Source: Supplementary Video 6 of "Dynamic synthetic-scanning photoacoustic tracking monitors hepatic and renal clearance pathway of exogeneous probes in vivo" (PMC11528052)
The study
The authors use photoacoustic tomography (laser excitation, ultrasound detection with a full-ring 512-element array) to follow injected drugs and probes through the liver and kidneys of living anaesthetised mice, with or without organ injury.

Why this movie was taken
It belongs to the kidney experiments with human IgG labelled with the dye ICG (20 nmol, tail vein), imaged at 780 nm in BALB/c nude mice with no, mild or severe cisplatin-induced acute kidney injury. The frames seen are labelled "Normal mouse" (saline-injected group). One panel shows a cross-section of the trunk at kidney level. Grey is the endogenous signal; the overlaid blue-to-red pseudo-colour is "Drug concentration", here the change from the pre-injection baseline attributed to ICG-IgG. Both scales run 0 to 1. Scale bar 2 mm. The printed clock runs from 00:00 s to 26:18 s; its format is unclear and it may be playback time, as the paper describes monitoring for 120 min. White arrows and text are added by the authors.

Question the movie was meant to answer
Where and when does the labelled IgG signal appear in an uninjured mouse, and how does it change with time?

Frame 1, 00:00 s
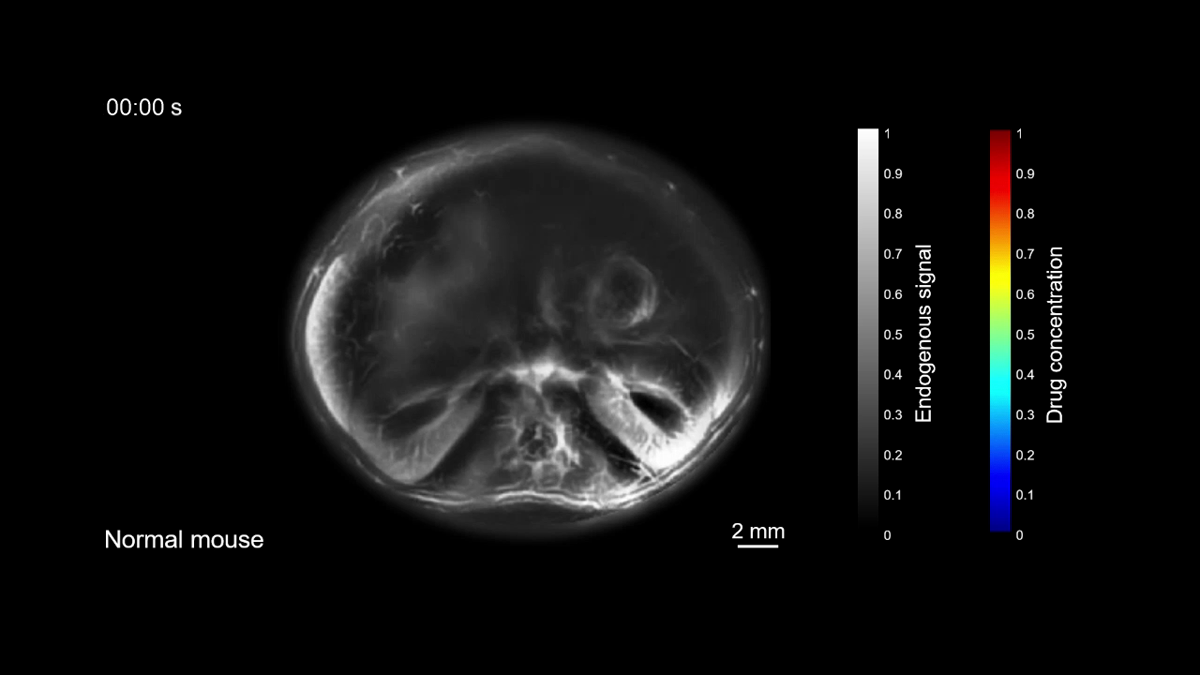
The kidneys here are at baseline, perfused with blood but carrying no detectable ICG-IgG: no drug overlay appears anywhere in the section. The grey contrast at 780 nm comes mainly from haemoglobin, so it maps blood. Two blood-rich kidneys flank the vertebra, their bright, finely striated parenchyma bordering darker pockets that are probably medulla or renal sinus. Bright tissue just ventral to the spine probably includes the great vessels, and a ring-like profile in the abdomen is probably a gut loop. Uneven brightness between the kidneys need not mean unequal perfusion, because light delivery also varies.

Mouse kidneys normally receive a large share of cardiac output, much of it passing through cortical glomeruli. There, fenestrated endothelium, basement membrane and podocyte slit diaphragms pass water and small solutes but largely hold back IgG (about 150 kDa). Labelled IgG should therefore reach the kidney in blood and stay mostly in plasma, with little entering the tubules. Cisplatin chiefly damages proximal tubule cells, and may also disturb perfusion and the filter; this saline-injected mouse supplies the uninjured reference. The test is where the signal appears and how long it lasts, bearing in mind that the overlay tracks the dye, whether or not it remains attached to intact IgG.

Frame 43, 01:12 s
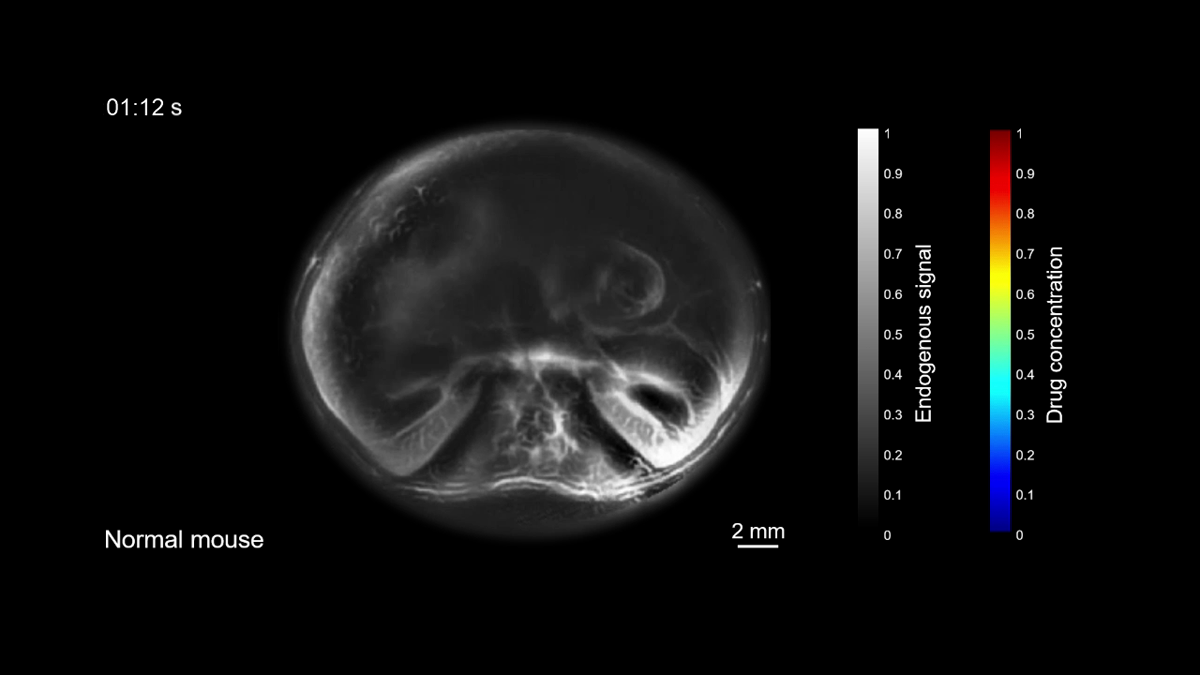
The kidneys still hold no displayable ICG-IgG: parenchyma, the tissue ventral to the spine and the body wall all remain free of drug overlay. That fits a pre-injection baseline, but the empty overlay is weak evidence. By 01:12 blood-rich renal margins have moved over places that were dark before, which subtraction from an earlier baseline should show as false gain, so the overlay is probably not drawn at all yet.

The anatomy holds almost still until 01:10. Then both kidneys move about 0.2 mm outward and 0.2 to 0.4 mm ventrally, and vertebra, gut loop and body wall change with them. The whole trunk has therefore been displaced. A breath caught by the acquisition is a good candidate, since breathing visibly moves this level of an anaesthetised mouse (PMC5974565); injection handling or a cut are others. The kidneys keep their blood-rich striated parenchyma and dark pockets, so their altered outlines and brightness do not show a perfusion change.

The printed clock passes from 00:28 to 01:06 in eight frames, which suggests playback seconds and frames at about 30 per second, with a new image only about every third frame. It cannot give physiological rates directly.

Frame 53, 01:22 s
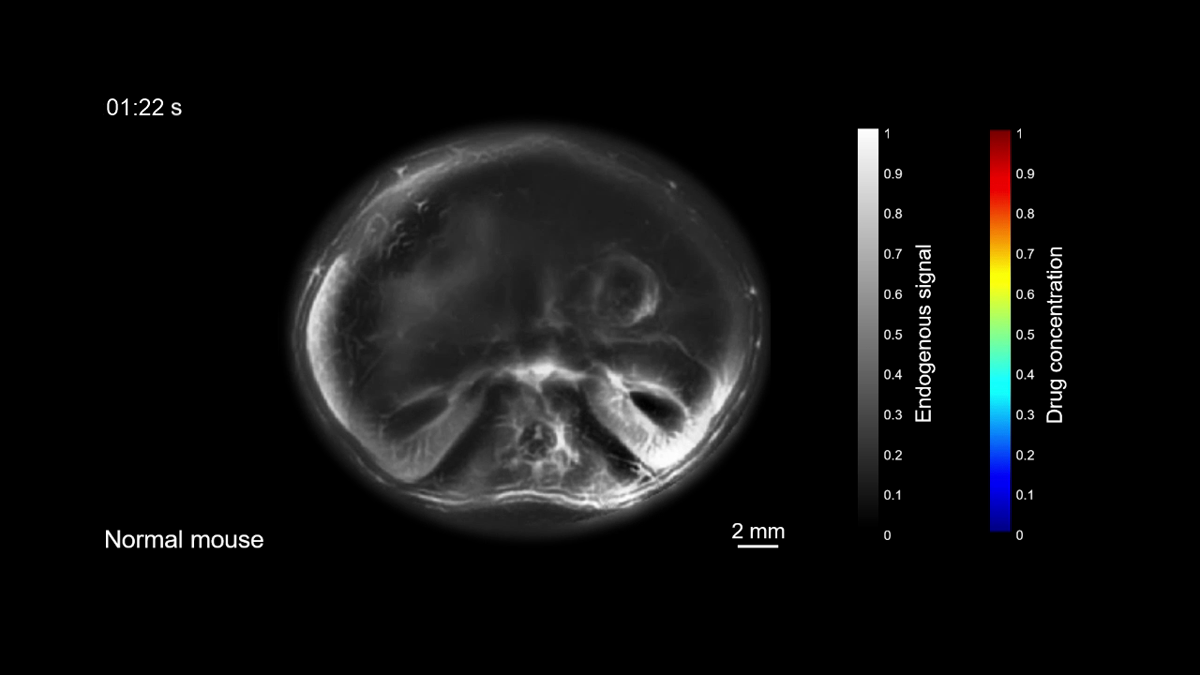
The kidneys still show no displayable ICG-IgG, and neither do the great-vessel region, body wall or gut. This still looks like baseline, although an overlay that is switched off, or a dose below the display threshold, would look the same.

The displacement seen at 01:12 was brief and reversible: by 01:18 the trunk has returned to its starting position, and it stays there through 01:22. Vertebra, both kidneys, gut loop and abdominal wall all go back to the arrangement of 00:00, with the blood-rich tissue ventral to the spine compact again and the bright flank crescent, perhaps the edge of liver or spleen, where it was. A quick excursion that reverses fully is more like a breath or a body movement than a lasting repositioning or a cut to another acquisition. The kidneys keep their striated parenchyma and dark pockets, so nothing here indicates altered renal blood flow.

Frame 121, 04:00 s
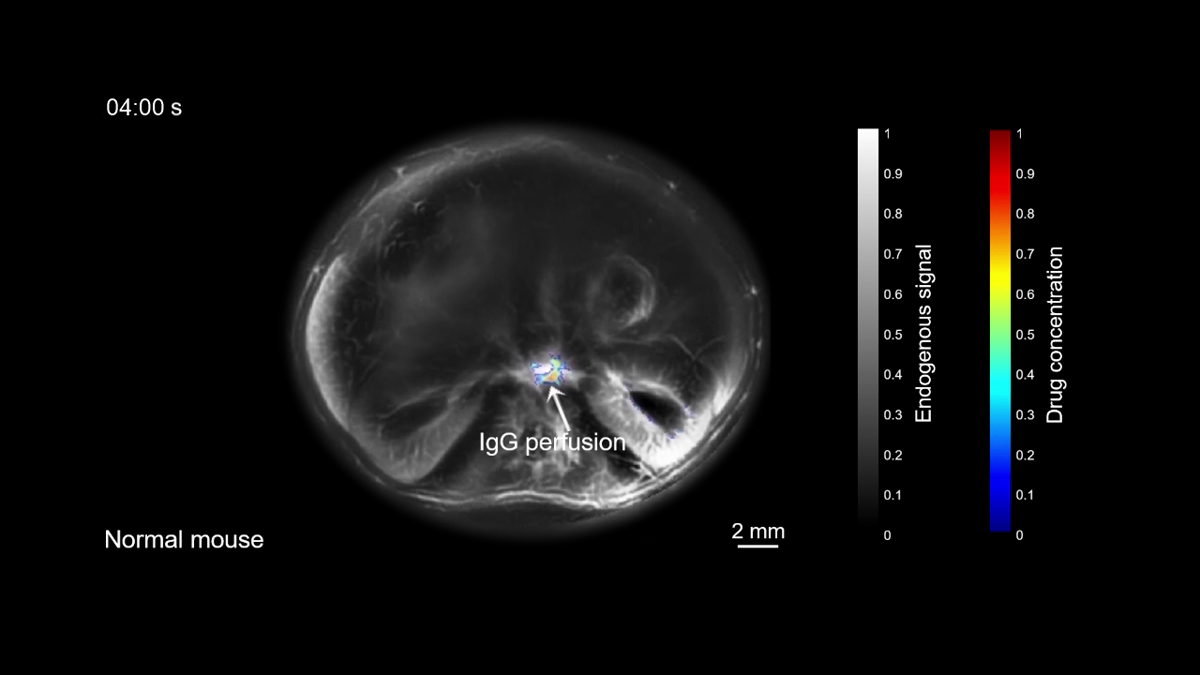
The kidney and its vessels appear to receive ICG-IgG in a first wave, after which the label is displayed almost only in the great vessels. The overlay begins at 02:28. In that single image mid-to-high signal flanks the midline, one patch reaching toward the brighter kidney, and low specks spread through that kidney's hilar parenchyma, around its dark pocket and along its lateral cortex. The kidneys lie within about 0.05 mm of their baseline position, so displaced tissue does not explain it. First passage of a concentrated bolus through renal vessels probably does, although one image, with nothing in the other kidney, could also hold a change in signal level.

By 03:00 the renal specks have gone and label sits in a compact patch ventral to the vertebra, marked "IgG perfusion" by the authors. It stays there through 04:00 at mid-to-high values, and its place fits the aorta, the inferior vena cava or both.

Renal parenchyma then stays almost free of overlay, with a faint line edging the brighter kidney's pocket by 04:00. Capillary blood diluted by tissue may fall below threshold. The vessel's uncoloured core was already near white at baseline, so saturation probably hides label there.

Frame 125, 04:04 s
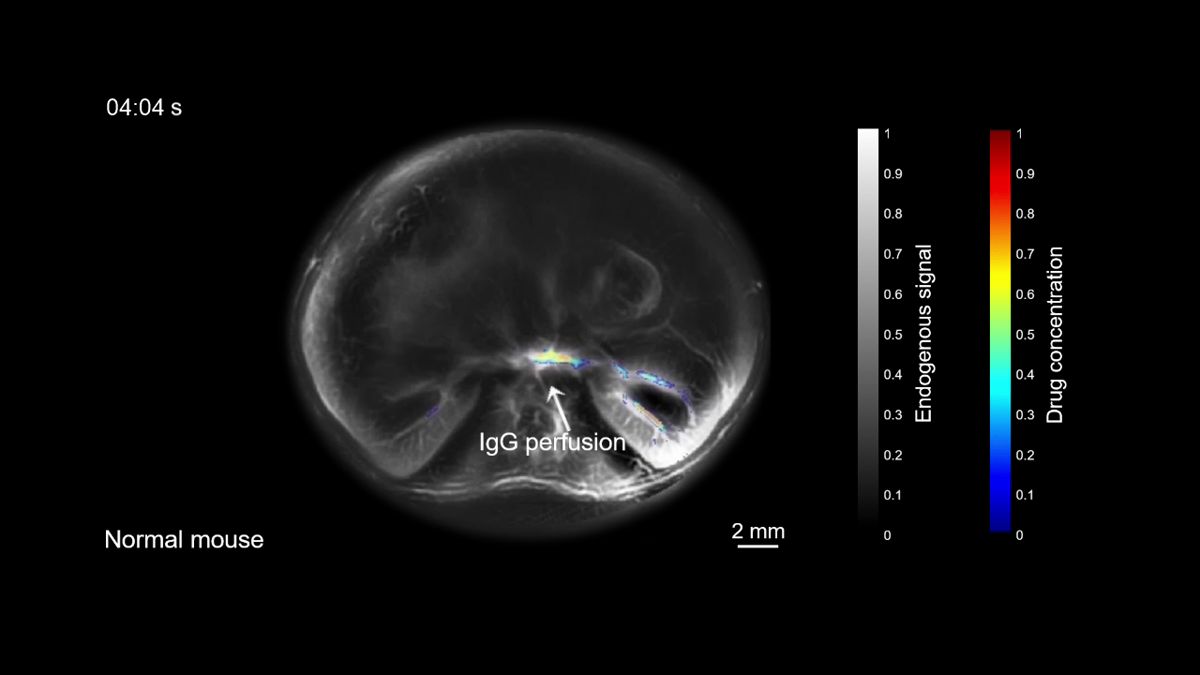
The trunk is displaced again, and most of the new renal signal probably reflects that displacement, not antibody reaching the kidneys. Within four frames both kidneys move about 0.15 to 0.25 mm outward and 0.15 to 0.35 mm ventrally, the same excursion as at 01:12. In the brighter kidney, overlay now lines both sides of the dark pocket, mid-to-high dorsally and lower along the ventral rim; the other kidney has one faint patch on its own pocket border. These are the places where the excursion at 01:12 alone, before any label was displayed, put blood-rich tissue over dark tissue. Subtracting a resting-position baseline would create such paired edges, so they are poor evidence for arcuate vessels or delivery of antibody.

The midline signal becomes a flat, high-value band reaching toward the brighter kidney. Blood-rich tissue has moved there too, but strong label was already present in these vessels, so the band probably combines circulating ICG-IgG with displacement.

The pocket's interior and most of the striated cortex stay free of overlay, so nothing shows antibody collecting in urine.

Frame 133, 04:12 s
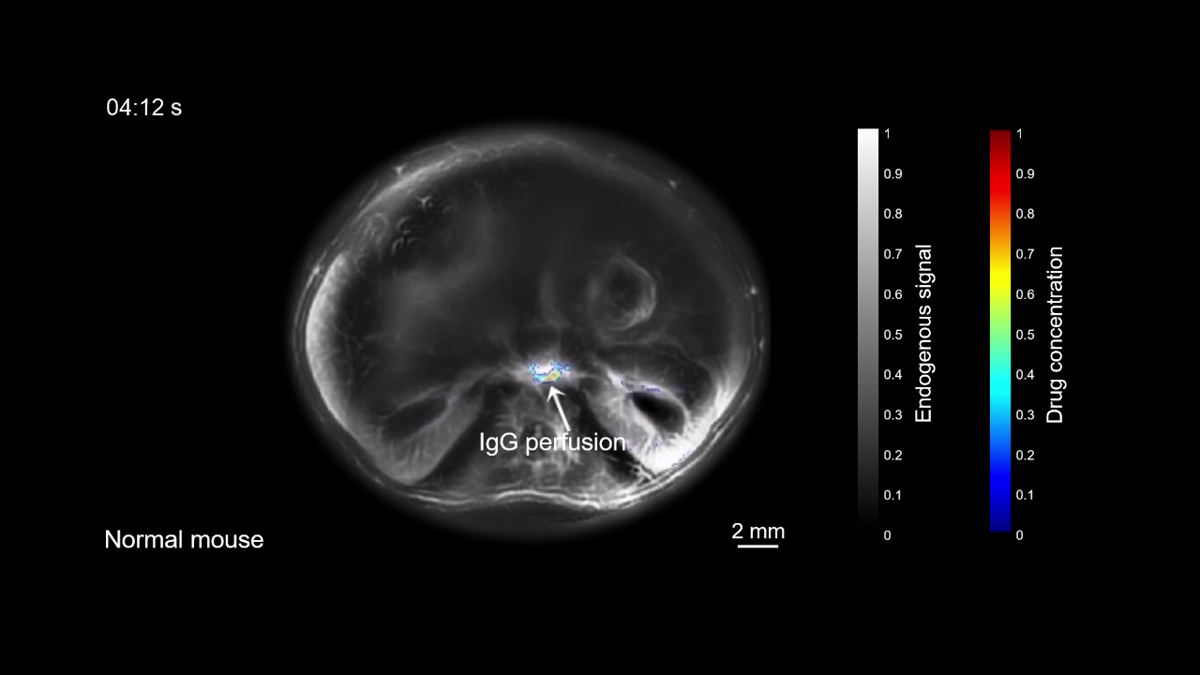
The great vessels still carry ICG-IgG, while the signal bordering the kidney's dark pocket goes as the trunk settles back. Through 04:08 the midline band and both pocket borders persist. By 04:12 the kidneys have returned to their baseline position and the midline overlay is compact again, with low-to-mid values around an uncoloured core and a higher patch dorsally. The strong dorsal border of the pocket has vanished, leaving a faint line on its ventral rim and specks near the outer cortex; the other kidney's patch has also disappeared.

This is not renal clearance. Borders that come and go with position are what a misaligned baseline produces, although vessels leaving the plane could add to it. Intact IgG would not leave this fast either: its half-life in mice is 6 to 8 days because the receptor FcRn rescues it from degradation (PMC5865129). The vessel patch is much as it was at 04:00, which suggests that the blood level has not changed visibly. The pocket remains free of overlay, so there is still no sign of antibody collecting in urine.

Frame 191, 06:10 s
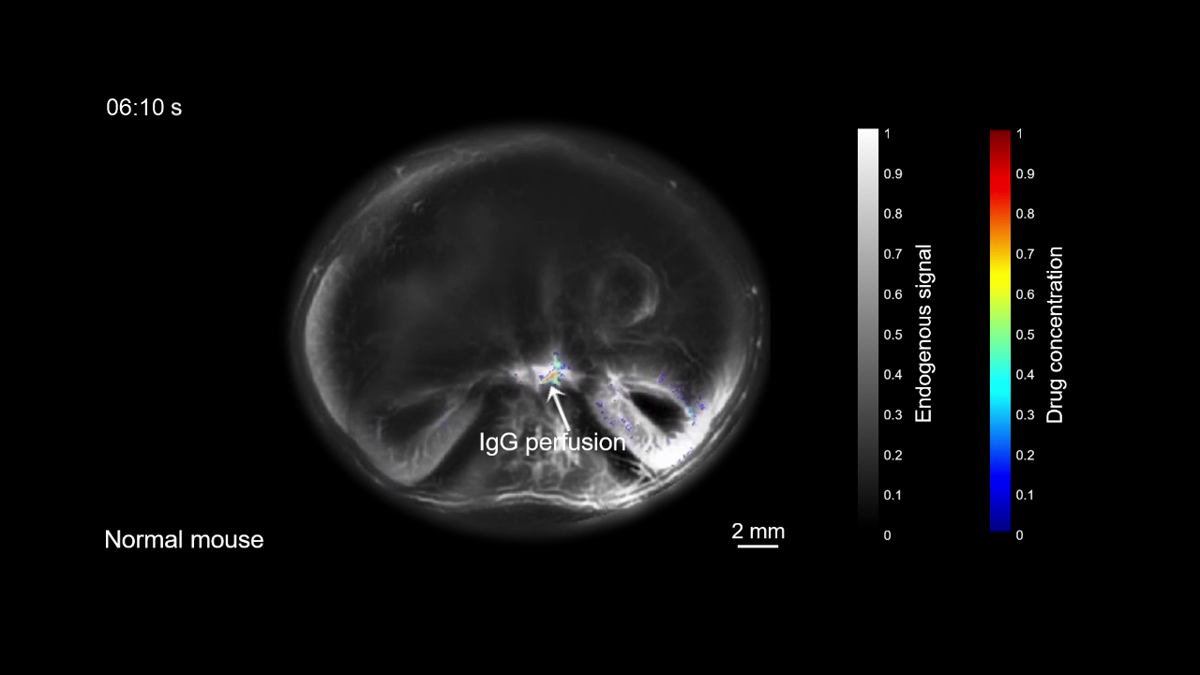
The blood at the midline still carries ICG-IgG, and low signal is again appearing in the parenchyma of the brighter kidney, which showed label briefly at 02:28. From 04:22 to 05:10 a thin ventral line beside its dark pocket extends laterally. From about 05:22, low-value specks also appear in the striated tissue on the pocket's medial side, and they remain at 06:10. The kidneys are near their baseline position, and the specks do not follow the edges that displacement produces, so antibody in renal blood, probably in small cortical vessels, is favoured over a subtraction error. The other kidney shows almost none, so delivery to both is not demonstrated.

The great-vessel signal narrows toward the brighter kidney while a mid-to-high dorsal patch persists. The gut loop fades over the same frames, so slow plane drift could explain the narrowing as well as antibody loss could.

The pocket remains unlabelled, giving no sign of passage into urine. The flank crescent, possibly liver or spleen, also lacks overlay, so no uptake is detectable there.

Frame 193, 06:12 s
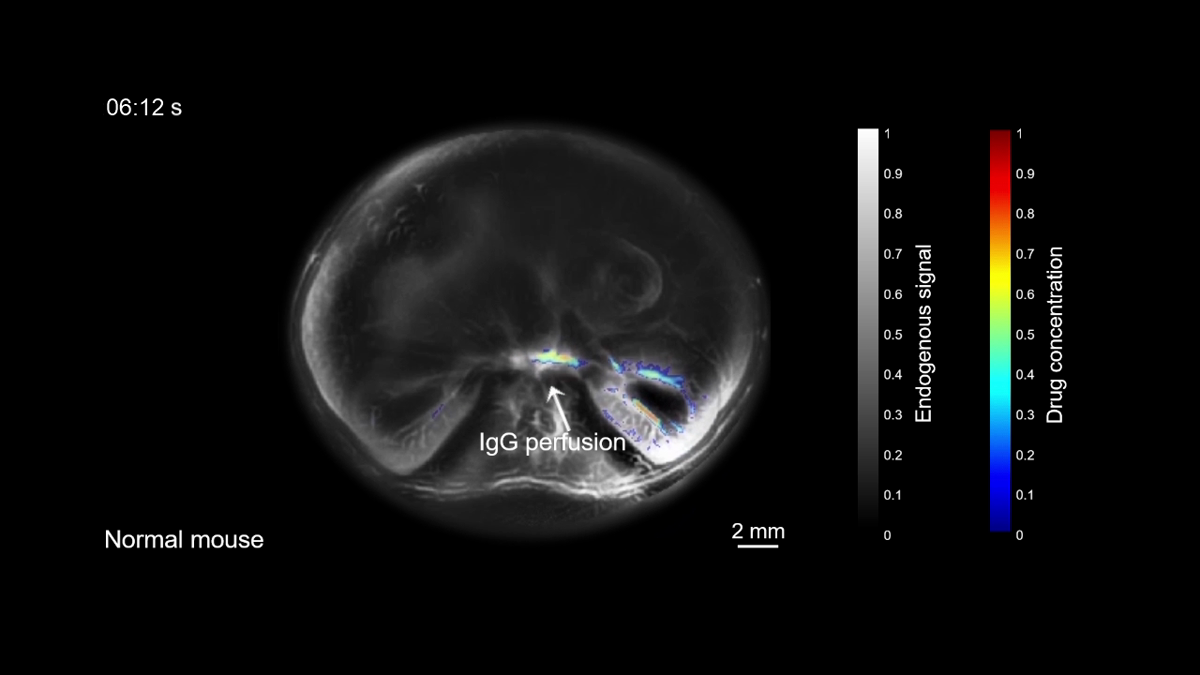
The brighter kidney again shows ICG-IgG signal along both sides of its dark pocket because the trunk has made the same excursion as at 04:04, not because antibody surged in. Within two frames the kidneys move about 0.2 mm outward and 0.3 to 0.5 mm ventrally, and vertebra, gut loop, body wall and overlay change together. The pocket's dorsal border reaches mid-to-high values and its ventral rim low-to-mid values, and the great-vessel signal becomes a flat band reaching toward this kidney.

This pattern repeats the edges that displacement alone would create, as the movement at 01:12 shows, so its return supports baseline misregistration more than labelled arcuate vessels. Label is not absent, however: the midline band stays as strong as at 04:04, which fits circulating antibody. Low signal along the outer cortex lies beside the medial specks already present at 06:10 and could be antibody in cortical blood.

A short labelled segment between the midline and the ventral rim may be part of a renal vessel near the hilum, but it belongs to the displaced position only. The pocket's interior shows overlay only near its borders, so there is still no sign of antibody in urine.

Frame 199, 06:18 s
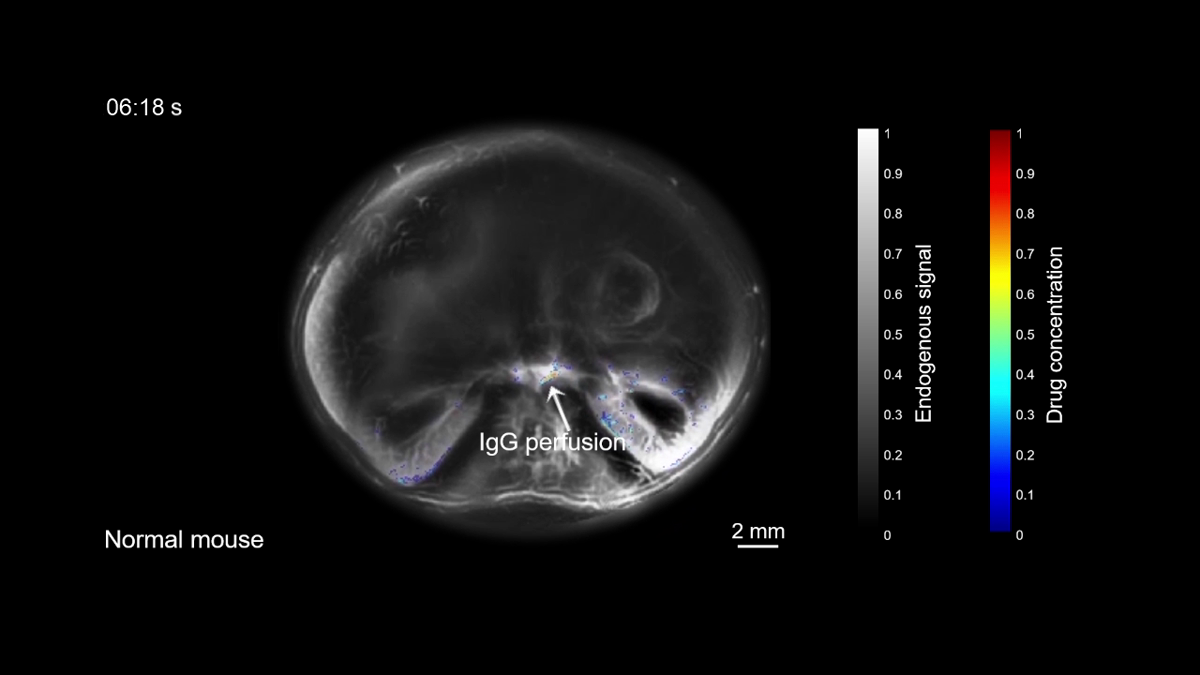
The great vessels show less ICG-IgG after the excursion than before it. The midline band peaks at 06:16, and by 06:18, when trunk, gut loop and body wall are back almost as they were at 06:08, a small mid-to-high patch with scattered specks is left, covering about half its former area. Trunk position alone therefore does not explain the drop. The vessel may have slipped slightly in or out of the plane, or blood label may be falling toward the display threshold; a real collapse in intact IgG within so few images would be unexpected.

The signal along both borders of the renal pocket nearly vanishes as the trunk settles, as before. Low-to-mid signal along the medial parenchyma of the brighter kidney, present at 06:16, remains after the return, though patchier. Low specks lay nearby at 06:10, so this region gives better evidence for antibody in cortical blood than the pocket borders do. The other kidney gains a low-value cluster at its outer pole, perhaps cortical blood too.

The pocket stays unlabelled, so passage into urine remains undetected.

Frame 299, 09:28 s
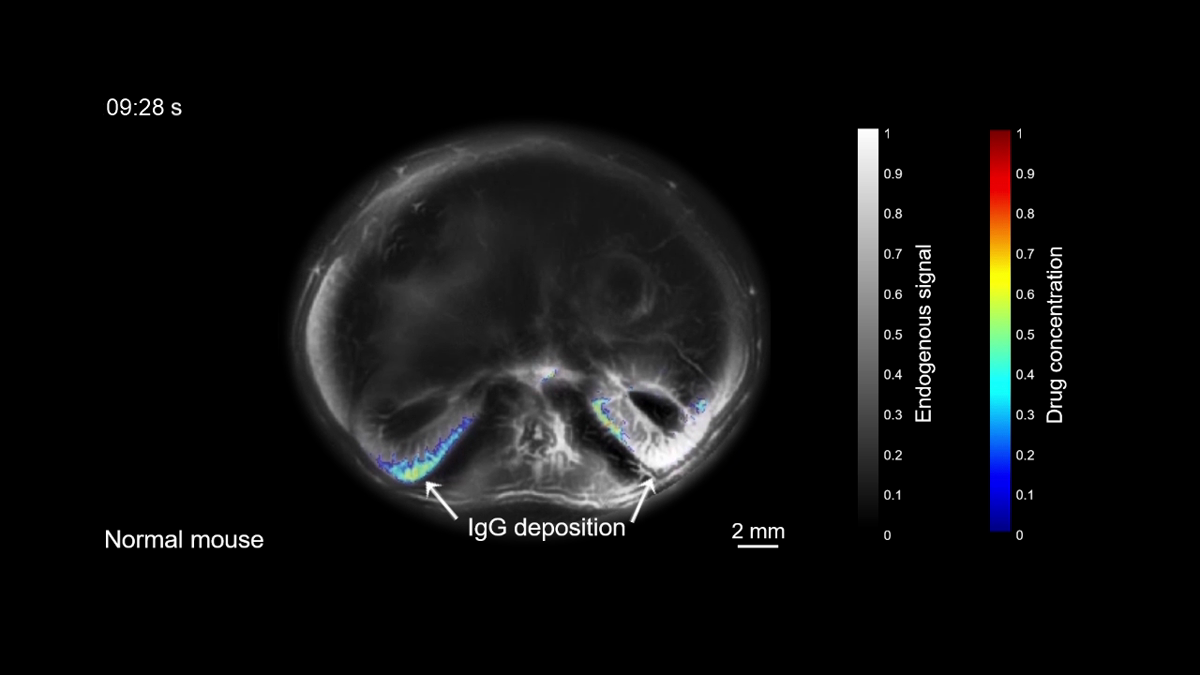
ICG-IgG, or dye released from it, builds up in the outer cortex of both kidneys, the region the authors mark "IgG deposition". In the dimmer kidney, low specks flicker until 07:10; at 07:12 they become a continuous dorsal band that reaches its full extent, about 6 mm², with mid values. It then holds near that level with brief dips, notably at 09:00 and 09:06 when the trunk is slightly displaced, and is still strong at 09:28. Its toothed inner edge follows the parenchymal striations. The other kidney's medial cortex reaches mid-to-high values by about 07:20, is widest near 08:02, then narrows without losing intensity; its bright dorsal pole stays uncoloured, probably because the image is saturated there.

The dimmer kidney lies within about 0.1 mm of its baseline position, while the band is up to about 1 mm thick and does not follow the edges that displacement produces. Real label is therefore much more likely than misregistration.

The great-vessel signal shrinks to a flickering streak, so cortical blood alone explains this rise less well. Retention in glomeruli, where podocytes can take up IgG (PMC6392300), or proximal tubule uptake of small amounts of filtered label, is possible but unresolved here. The dark pockets remain unlabelled, so urinary passage is still undetected.

